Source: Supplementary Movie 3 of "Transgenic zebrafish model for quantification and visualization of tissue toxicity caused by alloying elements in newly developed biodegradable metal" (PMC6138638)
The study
The authors expose zebrafish embryos, from 6 hours post-fertilization (hpf), to chloride salts of metals used in biodegradable magnesium implants (Mg, Zn, Ca, Y, Al). They examine the heart, blood vessels, liver and nervous system in transgenic reporter lines, and test cultured cells in parallel.

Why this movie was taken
It is the control recording at 72 hpf for the aluminium chloride (AlCl3) experiment, to be compared with a movie of an embryo in 25 µM AlCl3 at the same age. The embryo is from the Tg(cmlc2:EGFP) line, in which the cardiac myosin light chain 2 promoter drives EGFP, so green marks cardiac tissue. Single panel, fluorescence microscopy, one live embryo; 78 frames of 320 by 240 pixels. No clock or scale bar is visible in the first and last frames, and the frame interval, playback speed, orientation and exact microscope are not stated for this movie.

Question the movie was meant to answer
What do the shape and beating of the heart look like in a control embryo at 72 hpf?

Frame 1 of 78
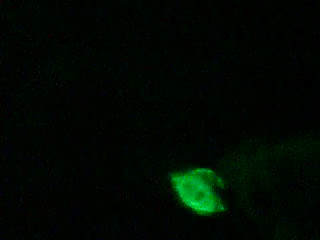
The heart of a 72 hpf zebrafish is a two-chambered pump: blood enters the thin-walled atrium through the sinus venosus, crosses the atrioventricular canal into the thicker-walled ventricle, and leaves through the outflow tract. Pacemaker cells at the venous pole start each beat; the action potential crosses the atrium, slows at the canal and then sweeps the ventricle, where calcium release drives actin and myosin to shorten the wall. By this age looping normally sets the two chambers side by side. Because cmlc2 is active in the myocardium of both chambers, EGFP outlines the muscle, while blood and endocardium stay unlabelled. This untreated embryo gives the reference shape and rhythm against which 25 µM AlCl3 will be judged.

Here the heart is compact, with its chambers overlapping as expected after looping. The strongly labelled mass is probably the ventricle with part of the atrium lying over it, since two layers of EGFP-labelled muscle add up in projection. The thinner, dimmer arch against its side is probably atrial wall not backed by ventricle. The faint haze beside the heart is probably yolk or body autofluorescence. The mass is dense apart from one small dim spot, which could be lumen, the canal or a fold, so one frame cannot show how full either chamber is.

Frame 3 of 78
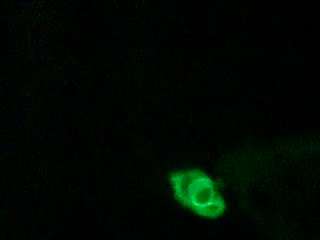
The heart has moved through part of a beat, probably atrial contraction filling a relaxing ventricle. The thin arch on the yolk side, the likely atrium, draws inward within one frame and is gone by the next, while the ventricle opens at both ends: the lower end rounds out from a pointed tip into a lobe with its own dim lumen, and another dim space appears toward the pointed opposite end. The ventricle therefore probably spans the heart's length. Such reciprocal movement fits blood passing from one chamber to the other: atrial muscle shortens while ventricular myocytes, clearing calcium from their myofilaments, lengthen and let the wall stretch.

The EGFP-labelled ring that appears around a wider dark centre could be the atrioventricular canal seen nearly end-on, or the shrunken atrium overlapping the ventricle; a projected view cannot separate these. With the frame interval unknown, this gives no heart rate.

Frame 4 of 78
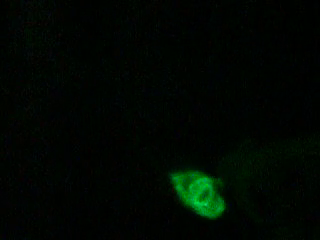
The opening in the middle of the heart is tightening just as the ventricle's wall first begins to draw in. The ring's dark centre narrows from a broad, rounded opening to an oblique slit about half its former area, although the ring's outer outline keeps its size. On the ventral side near the pointed end the ventricle's wall moves inward, while the lower lobe stays rounded and the pointed end itself keeps its place. Ventricular myocytes in that part are therefore probably starting to shorten as calcium activates their myosin, although a shift of the heart could add to the movement.

If the dark centre is the atrioventricular canal, this is the narrowing that would help limit backflow as ventricular contraction begins; if it is the lumen of the atrium seen through the ventricle, it would be the end of atrial emptying. The timing fits either, and the valve tissue itself is unlabelled. The lower lobe's lumen and the sharp seam above it have also faded, but the whole heart is dimmer in this frame, so that loss is weak evidence for wall thickening.

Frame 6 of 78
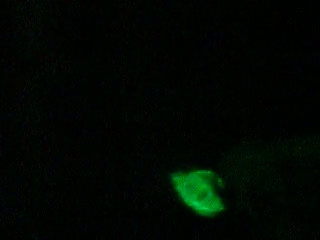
The ventricle is now contracting while the atrium refills, the reverse of the exchange seen in frame 3. The ventricle's rounded lower lobe draws in stepwise over two frames until its end is a narrow, straight-edged tip, as expected when calcium-activated myocytes shorten and expel blood toward the outflow tract. Meanwhile the thin labelled arch returns on the yolk side around a dim space, so atrial muscle is probably relaxing and stretching as venous blood enters. The small labelled patch beside it may be myocardium at the inflow end.

The rounded outline in the middle of the heart widens toward the pointed end as the ventricle shrinks, while its dark centre becomes a small spot. That favours the outline being the filling atrium overlapping the ventricle, rather than the canal alone as I considered in frame 3; the spot could still be the canal or a fold. The heart is nearing its frame 1 shape, suggesting that most of one beat has passed, provided no beat was missed between frames.

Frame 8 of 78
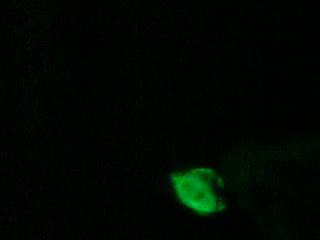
The heart is probably finishing ventricular ejection while the atrium takes in the last of its venous blood. The changes are now smaller than the collapse of the lower lobe seen by frame 6. The ventricle's lower margin draws in slightly more, fitting myocytes near full shortening, and the thin atrial arch bows a little farther outward around a wider dim space, as relaxed atrial muscle would when stretched by inflow. The rounded outline overlapping the ventricle also spreads until it nearly meets the heart's wall near the pointed end, which further supports my reading of it as the filling atrium.

The central dark spot has softened and a second dim area lies beside it toward the pointed end. These could be the lumen or folds of overlapping wall, so they do not show whether the canal is open. At the lower tip a narrow dim space, already starting in frame 7, separates a small labelled edge from the dense ventricular wall. The ventricle is still drawing in there, so this is probably the edge of the filling atrium or a fold rather than ventricle refilling; compression blurs its exact shape. Neither chamber has visibly begun the next reversal.

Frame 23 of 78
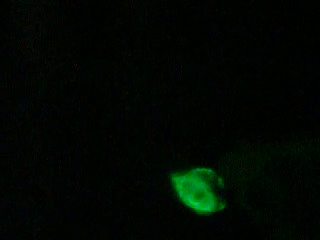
The heart is repeating the same coordinated beat, and it is back in the state of frame 8: atrium wide, ventricle drawn in. In the latest cycle the atrial arch collapses within about two frames while the ventricle opens at both ends; the ventricle then narrows and the arch reopens more gradually, over about five. Fast conduction through atrial muscle probably explains the abrupt collapse, whereas refilling depends on relaxation and low-pressure venous return. Ventricular shortening follows atrial shortening as before, consistent with one-to-one conduction across the canal.

The atrium has collapsed twice since frame 8, at about frames 10 and 18, so two complete beats fit these 15 frames and one takes about seven and a half. No dilation, lasting shape change or failed contraction is visible, but no rate can be given without the frame timing.

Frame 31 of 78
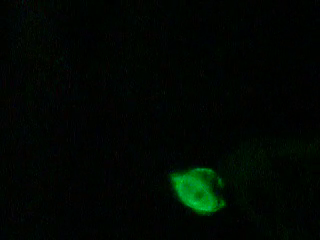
The heart completes about one more coordinated beat and returns to nearly its earlier state, atrium wide and ventricle drawn in. The atrium collapsed between frames 24 and 25. At frame 31 a small labelled loop around a dim space again stands off the ventricle's lower tip while the atrial arch is full. The ventricle's lower wall is still drawn in and no lumen has reopened toward the pointed end, so this is probably not the start of ventricular filling. The loop lies along the rounded outline continued from the arch and the likely inflow patch, and at frame 24 it closed up just before the atrial collapse; it is probably stretched atrial wall near the inflow, or a fold.

The central ring is compact and bright when the arch disappears, then widens and dims as the arch returns. This strengthens its reading as atrial wall overlapping the ventricle: contraction packs the same EGFP-labelled muscle into less area. The dark centre persists throughout and could still be the canal or a fold.

The beat's length and the heart's shape hold, with no sign of dilation or a missed contraction.

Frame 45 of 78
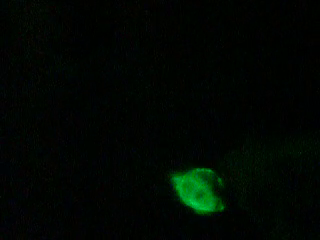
The control heart keeps a steady rhythm and shape: the atrium is again full and the ventricle drawn in, much as in frame 31. The atrium has collapsed twice since then, at about frames 33 and 40. Frame 45 is caught slightly earlier in its beat than frame 31, with the loop at the lower tip less open, as expected for a beat of about seven and a half frames rather than seven. Such even spacing fits stable pacemaker firing and complete recovery of the myocardium between beats.

In the latest beat, the switch from full to collapsed atrium takes about one frame, between 39 and 40, as the ventricle swells at both ends. The ring's dark centre then tightens to a slit at frame 41. The lower lobe is still distended, but the ventricle's ventral wall near the pointed end has already begun to draw in, so late atrial emptying and narrowing of the canal at the onset of ventricular contraction both remain possible. From frame 42 the ring's outline widens as the atrium refills, but its dark centre stays small, so that spot is probably the canal or a fold rather than the whole atrial lumen.

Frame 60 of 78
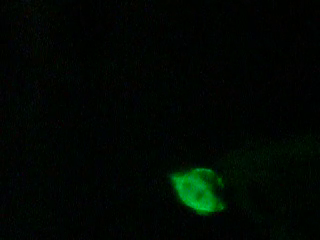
The control heart keeps the same shape and beat: the atrium is again full and the ventricle drawn in, as at frame 45. The atrium has collapsed at about frames 48 and 55, so exactly two beats fit these 15 frames and the beat stays at about seven and a half frames, with no sign of slowing.

The latest beat suggests how contraction travels through the atrium. At frame 54 EGFP-labelled muscle crowds into the space beneath the atrial arch, and by frame 55 the arch has collapsed while the ventricle opens at both ends. At frame 56 the patch at the likely inflow end is already partly visible again, although the central ring is at its smallest and its dark centre has become a slit. Myocytes near the pacemaker region, activated first, may therefore be relaxing while those nearer the canal are still shortened. The lead is less than one frame, and overlap or movement in depth could mimic this order. The ventricle's wall near the pointed end is already drawing in at frame 56; its lower end follows over frames 57 to 59 as the atrium refills.

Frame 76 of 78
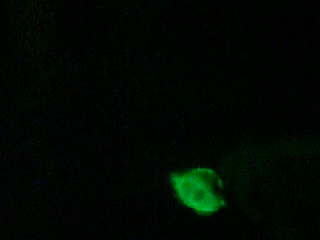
The control heart keeps its shape and one-to-one beat to nearly the end of the recording, with the atrium full and the ventricle drawn in again. Atrial collapses at frames 25, 40, 55 and 70, with one other between each pair, give about 7.5 frames per beat, so pacemaker firing looks regular.

In frame 76 a tiny labelled loop around a dim space stands at the ventricle's lower tip while the atrial arch is still full. This repeats frame 31; the ventricle's lower wall is again still drawn in, so the loop is probably atrial wall or a fold rather than early ventricular filling. The likely inflow patch is again partly visible at frame 71 while the central ring is compact, so the order in frame 60 is reproducible, though overlap could still explain it.

The central dark spot enlarges at frame 69 as atrial muscle crowds inward, widens at frame 70, then narrows at frame 71 as the ventricle's wall near the pointed end starts to draw in. That timing fits a canal opening for filling and narrowing as ventricular contraction begins, but atrial lumen or a fold remains possible. The AlCl3 heart can be compared with this regular, reciprocal filling and emptying.

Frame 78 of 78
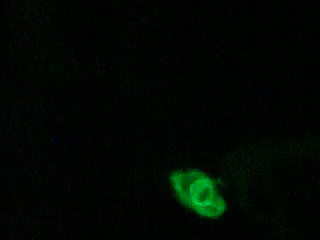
The atrium empties into the relaxed ventricle one last time, and the movie ends with the ventricle at or near its fullest. In frame 77 the atrial arch collapses and the lower tip swells into a lobe; by frame 78 atrial muscle is packed into a compact, EGFP-rich ring, while dim lumens show at both ends of the ventricle. The likely inflow patch is still only faint, so atrial relaxation has barely begun, if at all.

The dark centre widens at frame 77, then narrows to an oblique slit by frame 78 while the lower lobe is still swelling. The ventricle's wall near the pointed end has moved inward only slightly. The narrowing may therefore begin as atrial muscle finishes shortening and continue as ventricular contraction starts; whether the canal itself narrows cannot be seen without its labelled valve tissue.

This collapse comes seven frames after the one at frame 70, which was caught slightly later in its beat, so pacing holds. The control reference is a compact, looped heart whose chambers fill and empty alternately and regularly, though the absolute rate and pumped volume remain unknown.

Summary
The 72 hpf heart works as two muscular chambers in series: pacemaker-driven atrial contraction fills the ventricle, which then contracts while the atrium refills. In this unexposed embryo, EGFP in the myocardium shows the probable atrium as a thin arch continuous with a rounded outline, and the probable ventricle spanning the heart behind it. The central ring is probably the contracted atrium seen in overlap; a similar ring forms in the study's other untreated 72 hpf embryo, the YCl3 control, while a chamber at the pointed end opens.

The arch collapses and the ventricle's lower end swells at about frames 3, 10, 18, 25, 33, 40, 48, 55, 63, 70 and 77. The beat takes about 7.5 frames in both halves of the movie, with no missed ventricular expansion. Atrial collapse takes about one frame and cuts the distance from the central dark spot to the atrium's upper wall by about 40%; the atrium then reopens over about four frames. The ventricle begins to draw in near its pointed end (frames 4, 41, 56 and 71) and then at its lower end. The full-atrium state recurs almost unchanged at frames 23 and 60. Frame 78 ends with a compact atrium and filled ventricle. No lasting dilation or change of rhythm appears.

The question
The movie answers the question partly. Shape is fairly clear: the control heart is compact and looped, with overlapping chambers. Frames 1, 23 and 60 show the wide atrium and drawn-in ventricle; frame 78 shows the opposite state. Beating is also clear in pattern: the chambers alternate, all eleven ventricular expansions are regularly spaced, and each of the ten atrial collapses before the last is followed by ventricular narrowing.

Chamber identity remains probable, because overlap hides the canal and the orientation is unstated. Beats per minute cannot be given without frame timing, and ejected volume and blood flow are not visible. One embryo cannot define normal variation or show an aluminium effect.

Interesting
First, the likely inflow patch is partly visible again at frames 56 and 71 while the central ring is at its smallest. Atrial muscle may relax from the venous end toward the canal, following activation; in other zebrafish embryos contraction starts at the inflow region [PMC3473062]. Confidence is low because the lead is under one frame and overlap or movement in depth could mimic it. Fast light-sheet imaging with a voltage or calcium reporter would test it.

Second, a small loop around a dim space opens at the heart's lower tip before each atrial collapse (frames 31, 60 and 76). It looks like early ventricular relaxation, but the ventricle's lower wall keeps drawing in and its pointed-end lumen stays closed until the atrium contracts. The loop follows the atrium's filling instead and is probably stretched atrial wall near the inflow, or a fold. The repetition is convincing; the identity is uncertain. Three-dimensional imaging with an atrial-specific reporter would decide.

Third, the dark centre of the ring widens at atrial collapse and becomes a slit as the ventricle's wall starts to draw in (frames 70 and 71; beginning in 78). It may be the atrioventricular canal opening for filling and then narrowing, or atrial lumen or a fold. Confidence is low to moderate, because the end of atrial shortening falls at nearly the same time. An endocardial reporter such as kdrl or fli1a, imaged with the myocardium, would identify it.

